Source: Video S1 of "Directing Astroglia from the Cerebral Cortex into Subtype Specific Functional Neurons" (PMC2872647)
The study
The authors culture astroglia from the cerebral cortex of postnatal (P5–P7) mice, use retroviruses to force expression of transcription factors such as Neurog2 or Dlx2, and examine the fate of the cells.

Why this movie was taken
To follow living transduced cells, including some of known astroglial origin. Cultures come from GLAST::CreERT2/Z/EG mice given tamoxifen between P2 and P7, so recombined astroglia and their progeny carry GFP. The retrovirus encodes Neurog2-IRES-DsRed, so DsRed marks transduced cells. Both are shown in grey: left, DsRed, imaged every 6 h; right, GFP, same culture, every 12 h. Red (left) and green (right) arrows mark cells positive for both; beige crosses mark dead cells. Imaging began 18 h after infection. Printed clocks run from 1 day 18 h to 4 days 12 h (left) in the frames supplied; the two sides can differ, and whether zero is infection or imaging start is not stated. 20× objective; no scale bar.

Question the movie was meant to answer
What happens over several days to the shape and number of Neurog2-transduced cells, including those with the astroglial GFP label?

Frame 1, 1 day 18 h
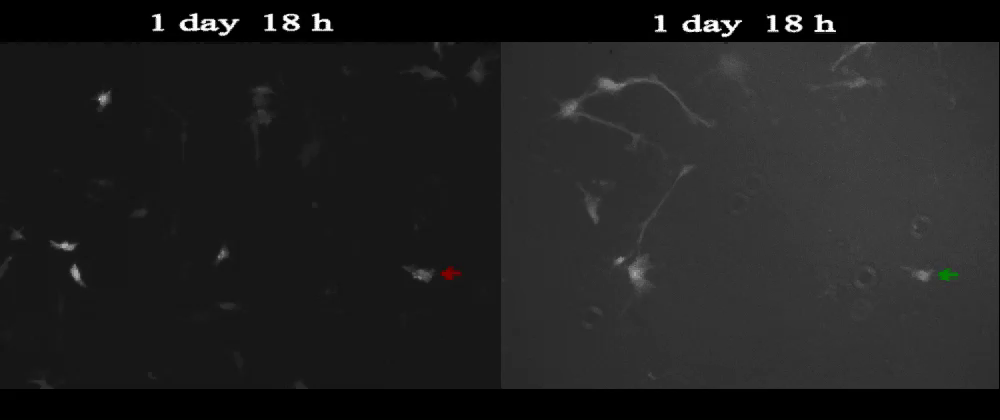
These are postnatal cortical astroglia, which in the cortex support neurons by clearing glutamate (partly through the transporter GLAST) and buffering potassium, and which normally stay glial. In culture many still divide, and classical retroviral vectors integrate only in dividing cells, so the virus reaches a proliferating subset. In those cells one transcript encodes both Neurog2, a proneural bHLH factor that drives glutamatergic neurogenesis in the embryonic cortex, and DsRed. GFP is an independent, heritable record that a cell or its ancestor expressed GLAST when tamoxifen was given. Because recombination is incomplete, lack of GFP does not rule out an astroglial origin. The test is whether Neurog2 can override glial identity, and whether the cells survive the attempt.

At this point few transduced cells look neuronal. The brighter DsRed cells are compact, angular or spindle-shaped, with short, blunt extensions; many others are faint, probably because the reporter is still accumulating or viral expression varies. Two of the dimmer cells already trail a long, thin process. The arrowed cell carries both markers, linking Neurog2 expression to an astroglial history, and it too is compact. Several GFP cells without obvious DsRed also have long, thin processes, so process length alone cannot prove conversion; change within followed, double-positive cells will be more telling.

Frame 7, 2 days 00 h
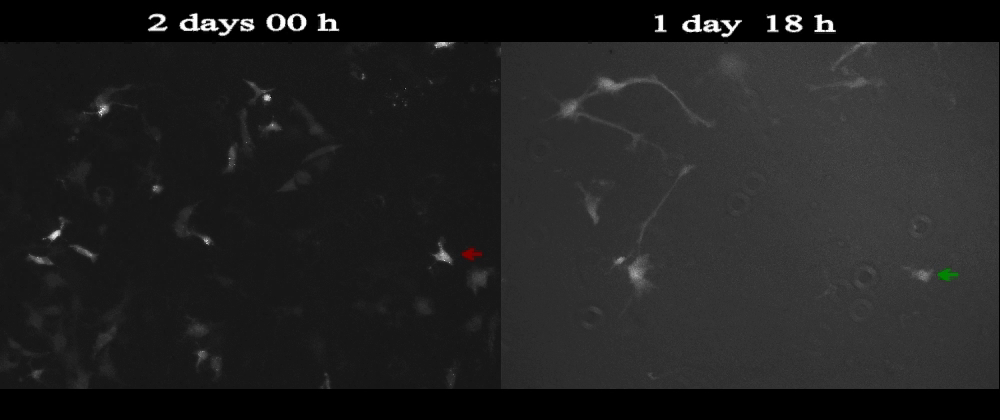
More cells now reveal the transgene: over 6 h DsRed brightens in several compact cells and emerges in many broad, flat ones that were barely detectable. Viral transcript is probably still being translated and slow-maturing DsRed accumulating, although a changed exposure could contribute, so the rise in visible cells is not evidence of proliferation. Two bright neighbours have become a group of three, which could mean division, a faint cell moving in or a cell brightening; 6 h sampling cannot tell.

The arrowed astroglia-derived cell has shifted and reshaped from a ragged, flattened form into a tighter, angular body with one short protrusion, and no long process yet. An unmarked bright cell is further on: its compact body, almost bare 6 h ago, now bears thin processes on two sides. Others have moved or turned spindle-shaped, so the cytoskeleton is being actively remodelled. This may be an early response to Neurog2, but cultured glia move and reshape too, and better contrast could reveal processes that were hidden before. The GFP image has not been updated, so it says nothing new about lineage.

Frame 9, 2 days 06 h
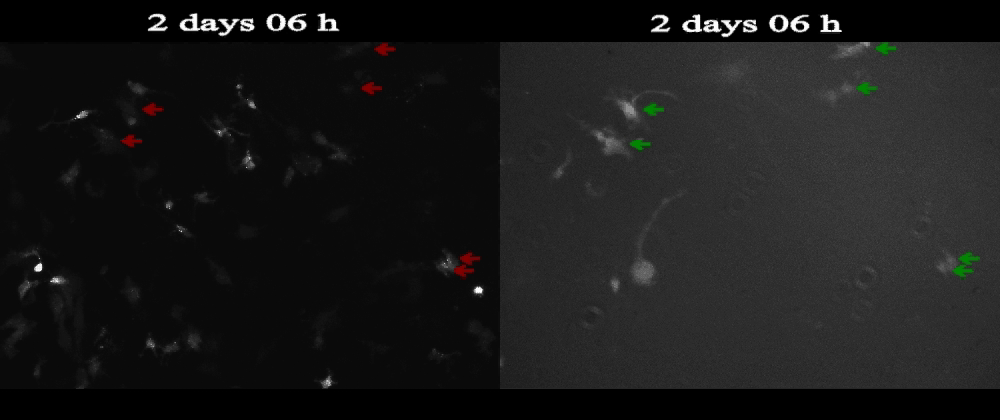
The astroglia-derived, Neurog2-transduced cell followed so far has probably divided: two adjacent double-positive cells are now marked where one was, consistent with daughters inheriting both GFP and the integrated provirus. Cytokinesis was not captured, so a neighbour moving in remains possible. If it is division, Neurog2 has not yet forced this cell out of the cycle.

Four more GFP cells are marked as double-positive, though their DsRed is faint. They probably express little transgene, or are accumulating it late. Two of them may be long-process GFP cells from 12 h ago, though the gap is too long to be sure. Both now have broader, ragged bodies; one has no long process, while the other keeps a long, thin, curved one, so withdrawal is only partial. An unmarked GFP cell has rounded up while keeping one process, which fits mitosis or early death. Near the sisters, an intensely bright DsRed sphere stands where a broad, flat cell lay 6 h ago; that cell has rounded up, through mitosis or early death. A few DsRed cells bear thin processes, one of them a tapered body with a branching tip, but neuronal conversion is not yet widespread.

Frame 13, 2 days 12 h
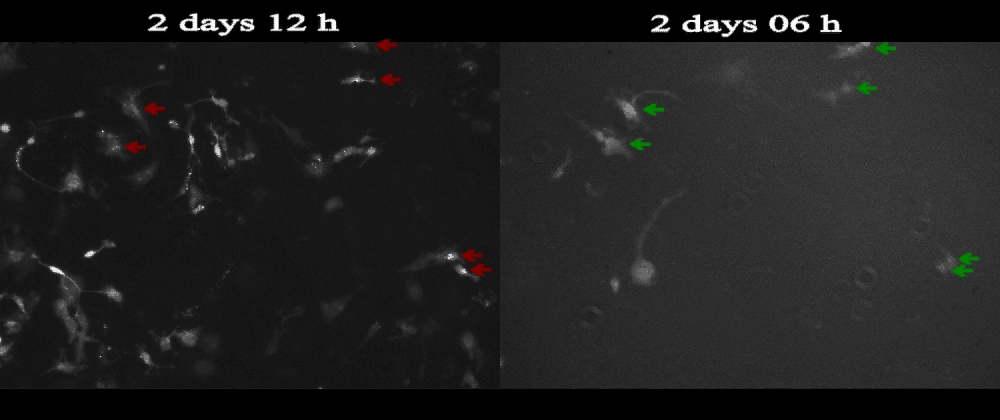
Many Neurog2-transduced cells now look neuron-like: small, bright, tapered bodies carry one or two long, thin processes, some curved and beaded, where most cells were compact or flat 6 h ago. Neurog2 has probably activated neuronal genes that help draw in the soma and extend neurites; in similar cultures it alters transcription within 4 h (PMC4509553). Clearly bright DsRed bodies have risen from about 18 to 41. The background is also brighter, so changed exposure or contrast may reveal cells and processes missed before, but bodies have also changed shape and position. Shape alone does not establish neuronal identity, and the beads could be DsRed aggregates.

The astroglia-derived cells respond unevenly. The probable sister pair has brightened and begun to separate. One lies at the end of a broad tail, but a fainter band already lay there 6 h ago, so the tail may belong to a neighbour. One formerly faint cell is now a bright spindle. Two others show clearer DsRed, confirming transduction, but remain broad and ragged. Transgene dose or timing may explain this lag. The very bright round cell near the pair has given way to a cluster of DsRed fragments, so its rounding probably led to death rather than division. GFP has not been updated.

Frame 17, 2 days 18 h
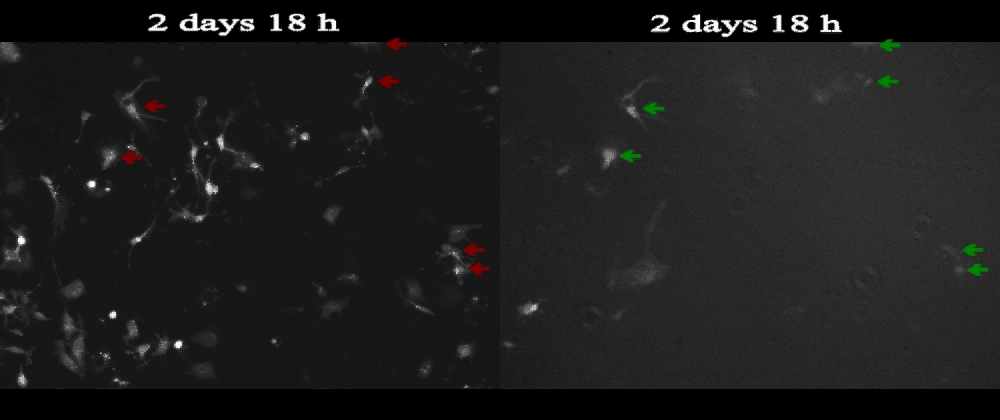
Process outgrowth is now accompanied by more signs of cell loss. Several very bright, round DsRed bodies have appeared, some beside small fragments, and two unmarked neuron-like cells, one a bright spindle and one with a curved, beaded process, are no longer recognisable. Some transduced cells are probably dying as they change fate, when a partly converted cell may lack the metabolic and trophic support a neuron needs. Mitotic rounding, process retraction or migration could explain some of them, and none is marked dead.

Other cells remain neuron-like: one has a small soma with two long, thin processes. One astroglia-derived cell has narrowed, kept its earlier long process and added another, in both DsRed and GFP, the clearest remodelling yet in a cell of known origin. The marked spindle persists with a tapered body and one process ending in a broad fan, perhaps a growth cone. A neighbour of the first has drawn in without extending neurites. The broad tail beside the probable sisters is gone, and they now have only short extensions. The rounded, unmarked GFP cell has spread again while keeping its process, which argues against death and fits mitosis.

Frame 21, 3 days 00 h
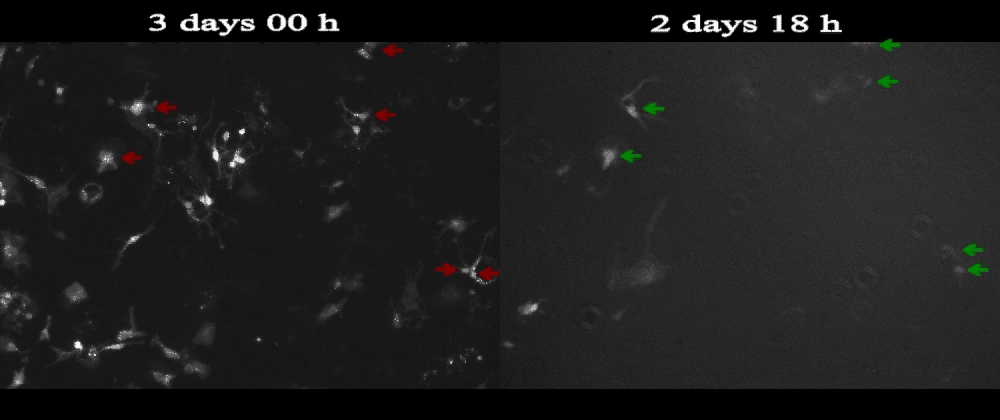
Neurog2-transduced cells are still diverging: some keep building processes while others are lost. Most of the very bright round bodies seen 6 h ago are gone or no longer recognisable, which strengthens the case for death and detachment over mitosis, although respreading after division is not excluded. One of them sat with fragments on the rim of a DsRed ring that has been faintly present since 2 days 00 h; the body is gone and the ring remains as a complete outline. The ring is probably a hollow-looking neighbouring cell, perhaps a phagocyte taking up debris, rather than the dying cell itself. The central group has lost much of its process network and now contains several bright, rounded bodies, probably stressed cells. None is marked dead.

Among astroglia-derived cells, the former spindle carries one longer process ending in a fan, and the probable sisters touch beside a long, thin process, so outgrowth has resumed. The cell that had remodelled most clearly has pulled back into a compact body with shorter extensions, and its broad neighbour remains short-armed. Repeated extension and withdrawal suggests that neurites are not yet stabilised, probably through immature microtubule support. GFP has not been updated.

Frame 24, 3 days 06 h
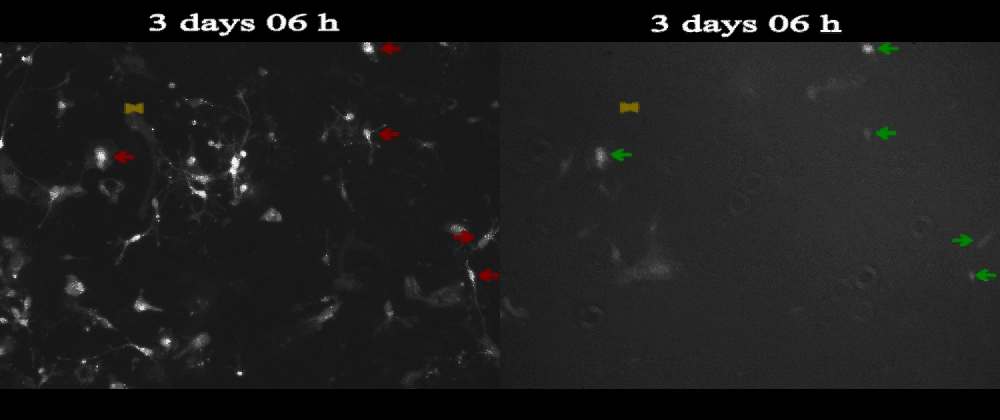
Neurog2-transduced astroglia are now splitting between death and further neuron-like differentiation. The cross marks the first confirmed death of a followed cell: the one that had remodelled most clearly has lost both DsRed and GFP, so reporter silencing alone is unlikely. Its earlier pull-back, which I read as unstable neurites, was probably the start of degeneration. Reaching a neuron-like shape does not guarantee survival; failed metabolic adaptation or missing trophic support could explain the loss.

Other survivors are advancing. The probable sisters have separated and elongated, one trailing a long, thin process, and another astroglia-derived cell has a small soma with fine processes. Two cells have instead condensed into bright bodies: the slow, broad one and a marked cell at the edge of the field. This could mean delayed conversion or stress. The central group has rebuilt a dense, beaded network, so it was not simply failing as I suggested. By contrast, a large GFP cell without detectable DsRed stays broad and flat, which supports a Neurog2 effect.

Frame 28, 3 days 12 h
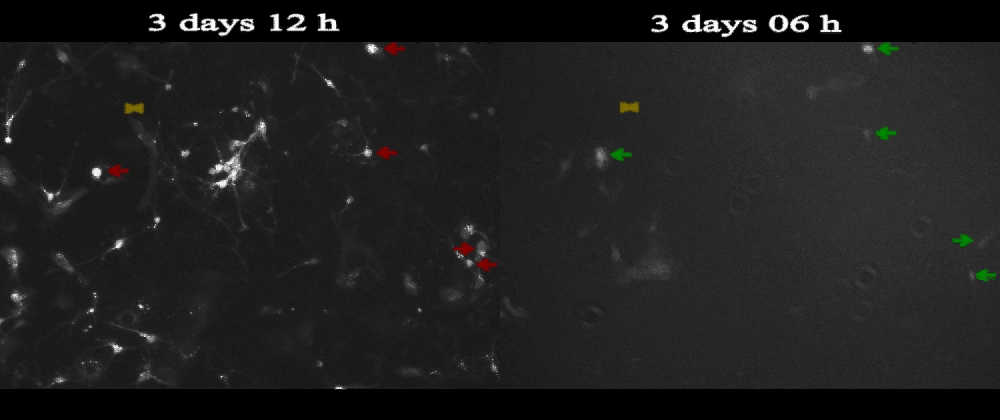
Surviving Neurog2-transduced cells are becoming more neuron-like as others disappear. Below the central group, a bipolar cell has shrunk its soma and drawn its processes longer and thinner. An astroglia-derived cell now has a small, round soma with fine radiating processes. This probably reflects a shift from a spread, adhesive cytoskeleton to microtubule-supported neurites, though shape cannot show excitability.

The central cells have pulled into a tight cluster with long, thin processes leading out, perhaps through cell-cell adhesion and neurite tension, although clumping of stressed cells is possible. Several broad or angular cells are gone or unrecognisable, with bright fragments in places, consistent with continuing death; reshaping or migration could also explain some.

The slow astroglia-derived cell is now a small, smooth, very bright sphere without clear processes, making stress or early death likelier than delayed conversion. The probable sisters have drawn together and their somata have shortened among other granular bodies. A long, beaded process still leads away beside the smaller, rounder one, so the elongated soma is unstable but outgrowth has not been abandoned. GFP has not been updated.

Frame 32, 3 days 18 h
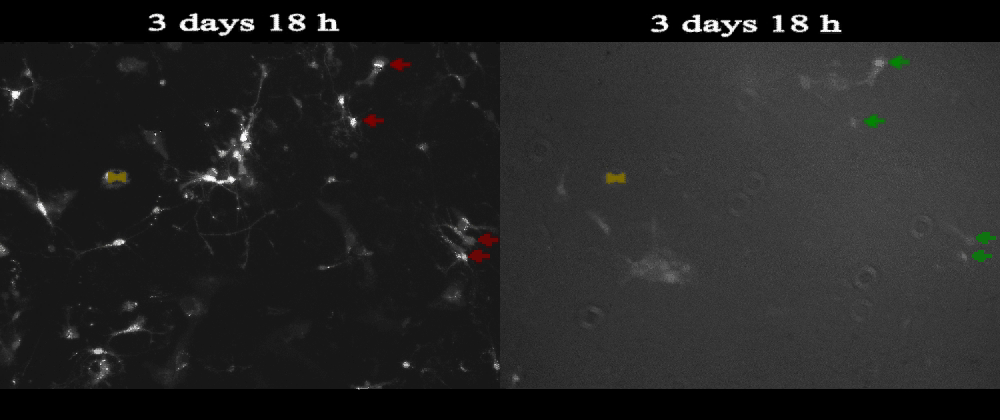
A second followed astroglia-derived cell has died. The bright, smooth sphere is now crossed and its bright GFP body is gone, so its condensation was stress leading to death, not delayed conversion. What remains at the site is a DsRed ring with one bright patch on its rim. It matches the ring-shaped neighbour beside which the cell had rounded up, so the remnant may be debris held by that neighbour, perhaps a phagocyte. Several thin, bipolar Neurog2 cells elsewhere are also missing or unrecognisable, so losses probably continue, though some may have moved or reshaped.

The four remaining marked cells still carry both reporters, now imaged at the same clock time. The probable sisters have elongated again beside a fan of processes, and one has a long, thin GFP-filled process, so the rounding of their somata was reversible. The marked cell that had been a bright, compact body now extends one broad, blunt process, and the small radiating cell has moved next to another DsRed cell.

The central cluster has loosened into a chain with long, curving processes, which makes simple clumping of dying cells less likely. The large GFP cell without evident DsRed remains broad, again pointing to Neurog2 rather than culture conditions alone.

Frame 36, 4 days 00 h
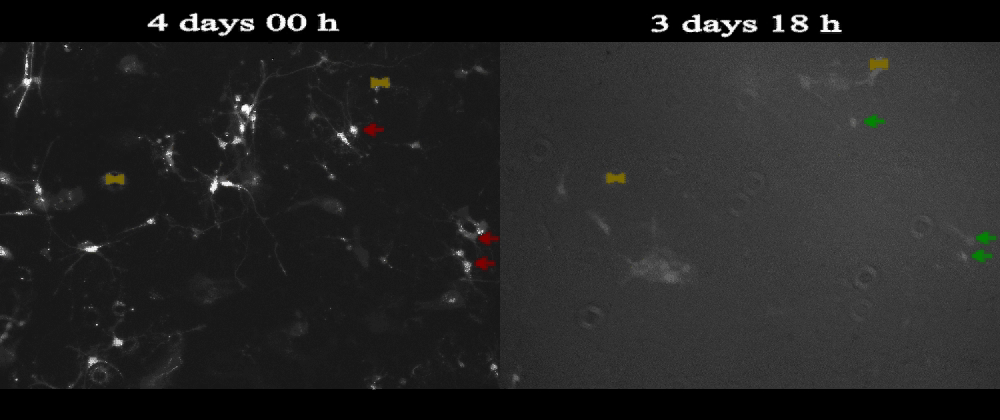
A third followed astroglia-derived cell has died, while surviving Neurog2 cells extend their processes further. The newly crossed cell was bright with one blunt extension 6 h ago and is now a few DsRed specks, as expected if it fragmented and detached. I read that extension as progress, but it was not lasting differentiation. GFP has not been updated, so its loss cannot yet be confirmed there. The collapse fits within one sampling interval, but this cell had already been an unusually bright, compact body at 3 days 06 h and 3 days 12 h. Stress, possibly metabolic, may therefore have begun well before the final breakdown.

The central chain has separated into two groups of compact somata. One sends a long, branching process well beyond its former tip; the other has a long, curving process. Probably microtubule-supported growth is now outpacing withdrawal, with somata moving apart. The small, round, marked astroglia-derived cell survives among fine processes, although some may belong to its elongated neighbour. The probable sisters persist, but their fan has been replaced by rounder bodies with short processes, so their shape remains unsettled.

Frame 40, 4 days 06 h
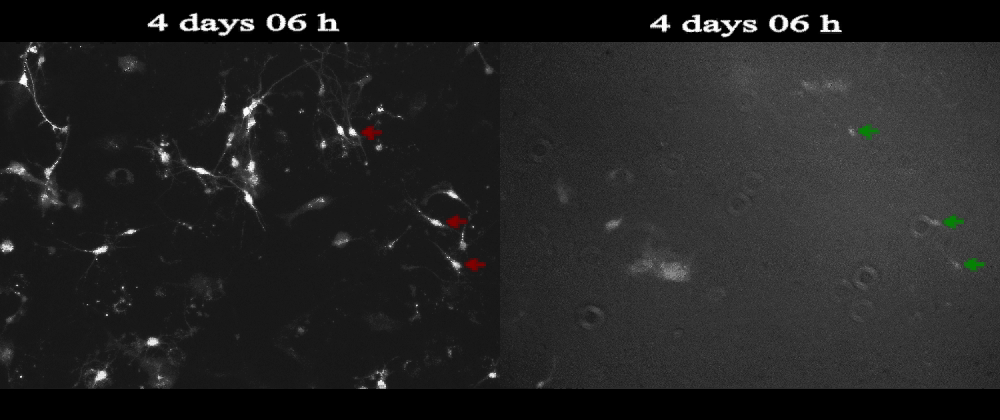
The surviving Neurog2-transduced astroglia are consolidating a neuron-like shape. The probable sisters have separated and changed from rounded bodies into smooth, tapered somata with thin processes, and both still carry GFP. The third survivor keeps a small, round, GFP-positive soma beside a second DsRed soma, among long, fine processes. GFP is now also absent at the third crossed site, supporting that death and leaving three of the six marked cells.

In the central group, somata have become spindle-shaped and lie in line, while a long, curving process has disappeared. One soma has probably advanced along its own process, as migrating neurons do, although simple retraction is possible. A cell nearby has lost most of its side branches but kept its main axis, suggesting pruning toward bipolarity. Another has lost its long process amid scattered fragments, so degeneration probably continues. The large GFP cell without evident DsRed remains broad.

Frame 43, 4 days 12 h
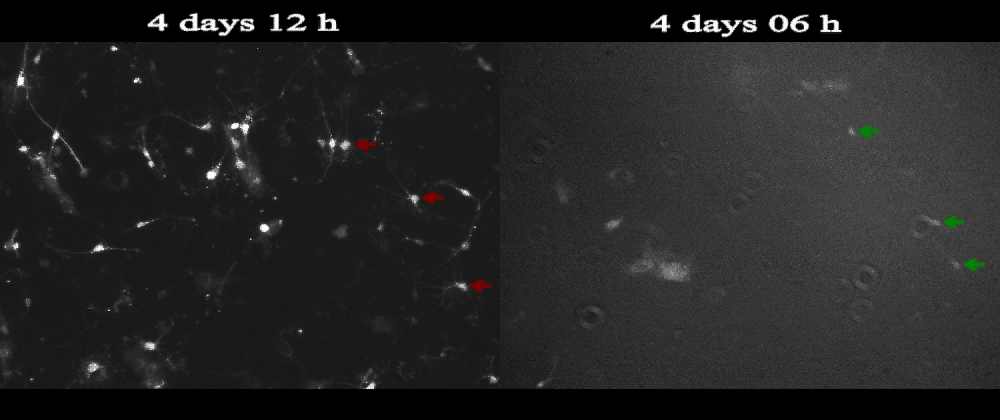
The surviving Neurog2-transduced astroglia keep a neuron-like form, although attrition continues around them. The probable sisters have moved about twice as far apart. Both now have small somata with several fine processes, which radiate around one and extend to the side and fan out beside the other. Such displacement suggests that they remain motile, perhaps pulling the soma along a leading process. The third survivor still has a small, round soma, now in a row with two DsRed neighbours among thin processes. GFP has not been updated, so astroglial origin rests on continuity of tracking.

Outside the central group, two bipolar cells have lengthened their processes, consistent with continued microtubule-supported growth. Within the group, the aligned spindle cells and much of their network are gone or unrecognisable. That weakens my reading of somal advance: degeneration or retraction may explain it better. Very bright, round bodies nearby, one beside a broad cell, are probably stressed or dying, though none is crossed. Overall, conversion of shape and loss of cells proceed together; neuronal function remains untested here.

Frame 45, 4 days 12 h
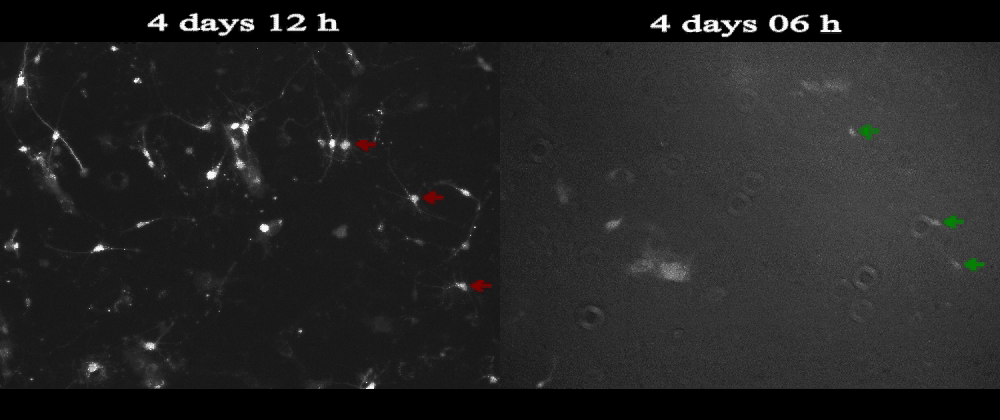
The Neurog2-transduced cells show no new change: both clocks and both images are the same as before, so no biological time has passed and this says nothing about whether the processes are stable.

At this last time point, three of the six marked astroglia-derived cells survive, with small somata or fine processes, and three have died. Because individual cells were followed, selective survival of pre-existing neurons cannot easily explain the change in shape; Neurog2 probably redirected the cells themselves. The sample is small, though, and two survivors are probably sisters, so the outcomes are not all independent. I leaned too heavily on the large GFP cell without evident DsRed: one broad cell is a weak control, and culture effects remain possible. Whether the deaths come from a failed fate switch, viral or transgene stress, or imaging damage cannot be separated here, nor can neuronal function be judged.

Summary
Postnatal cortical astroglia normally stay glial. Here a retrovirus makes dividing cells express the proneural factor Neurog2 with DsRed, while GFP independently records GLAST-lineage origin. At 1 day 18 h, transduced cells were mostly compact or angular, and DsRed then appeared in more of them. A bright unmarked cell bore thin processes at 2 days 00 h. By 2 days 06 h the first followed cell had probably divided, and six double-positive cells were marked.

From 2 days 12 h, many DsRed cells had tapered bodies and long, thin processes. Neurog2 probably activated neuronal genes that reorganise the cytoskeleton, though neither step was measured. Conversion was uneven and partly reversible: cells extended, withdrew and regrew processes. Meanwhile others rounded, fragmented or disappeared; one unmarked broad cell went from flat to sphere to fragments between 2 days 00 h and 2 days 12 h. Marked astroglia-derived cells were scored dead at 3 days 06 h, 3 days 18 h and 4 days 00 h. At 4 days 12 h, three survived with small somata and fine processes. Their GFP was last imaged at 4 days 06 h; a magnified companion movie (Video S2) of the probable sisters shows it in both at 4 days 18 h.

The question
Over about three days, many Neurog2-transduced cells changed from compact or flat shapes to small somata with thin processes, including cells of known astroglial origin. The movie answers the shape question fairly clearly: compare 1 day 18 h with 2 days 12 h and 4 days 12 h. It answers the number question partly. Of six marked cells, three died (crosses at 3 days 06 h, 3 days 18 h and 4 days 00 h). The earlier rise from one to six is mostly new marking and DsRed detection, plus one probable division. A rough count of clearly bright DsRed bodies rises from 6 at 1 day 18 h to 41 at 2 days 12 h and 55 at 3 days 06 h, then varies between 36 and 51, ending at 37; exposure, contrast and merging of neighbours affect it, so it cannot give birth or death rates. There is no control-virus culture here. In similar cultures control viruses produced no βIII-tubulin-positive neurons (PMC4509553). Neuronal identity and function, and Neurog2's causal role, remain unproven in this movie.

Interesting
1. One astroglia-derived cell probably divided between 2 days 00 h and 2 days 06 h, and both likely daughters later grew thin processes. Neurog2 may permit a division before fate change without requiring one: in Video S3 a single followed cell takes on a neuron-like shape without dividing. Moderately sure of the division; cytokinesis was missed. Test: image every 10–15 minutes with a cell-cycle reporter.

2. The somata of the probable sisters elongated (3 days 06 h), drew together and rounded while a long process remained beside them (3 days 12 h), then elongated again and had moved apart by 4 days 12 h. Conversion may pass through an unstable, motile stage before microtubules stabilise. Fairly sure of the reversals, unsure of the cause. Test: live microtubule and actin reporters, with doublecortin knockdown.

3. Death followed different courses: one cell died after remodelling, one after condensing into a sphere, and one after condensing, extending a blunt process and then fragmenting within 6 h. Partial conversion may create metabolic or trophic vulnerability, but viral or light toxicity is possible. Sure of the marked losses, unsure of the mechanism. Test: control virus, unimaged cultures, caspase and oxidative-stress reporters, and rescue with Bcl-2, antioxidants or trophic factors.

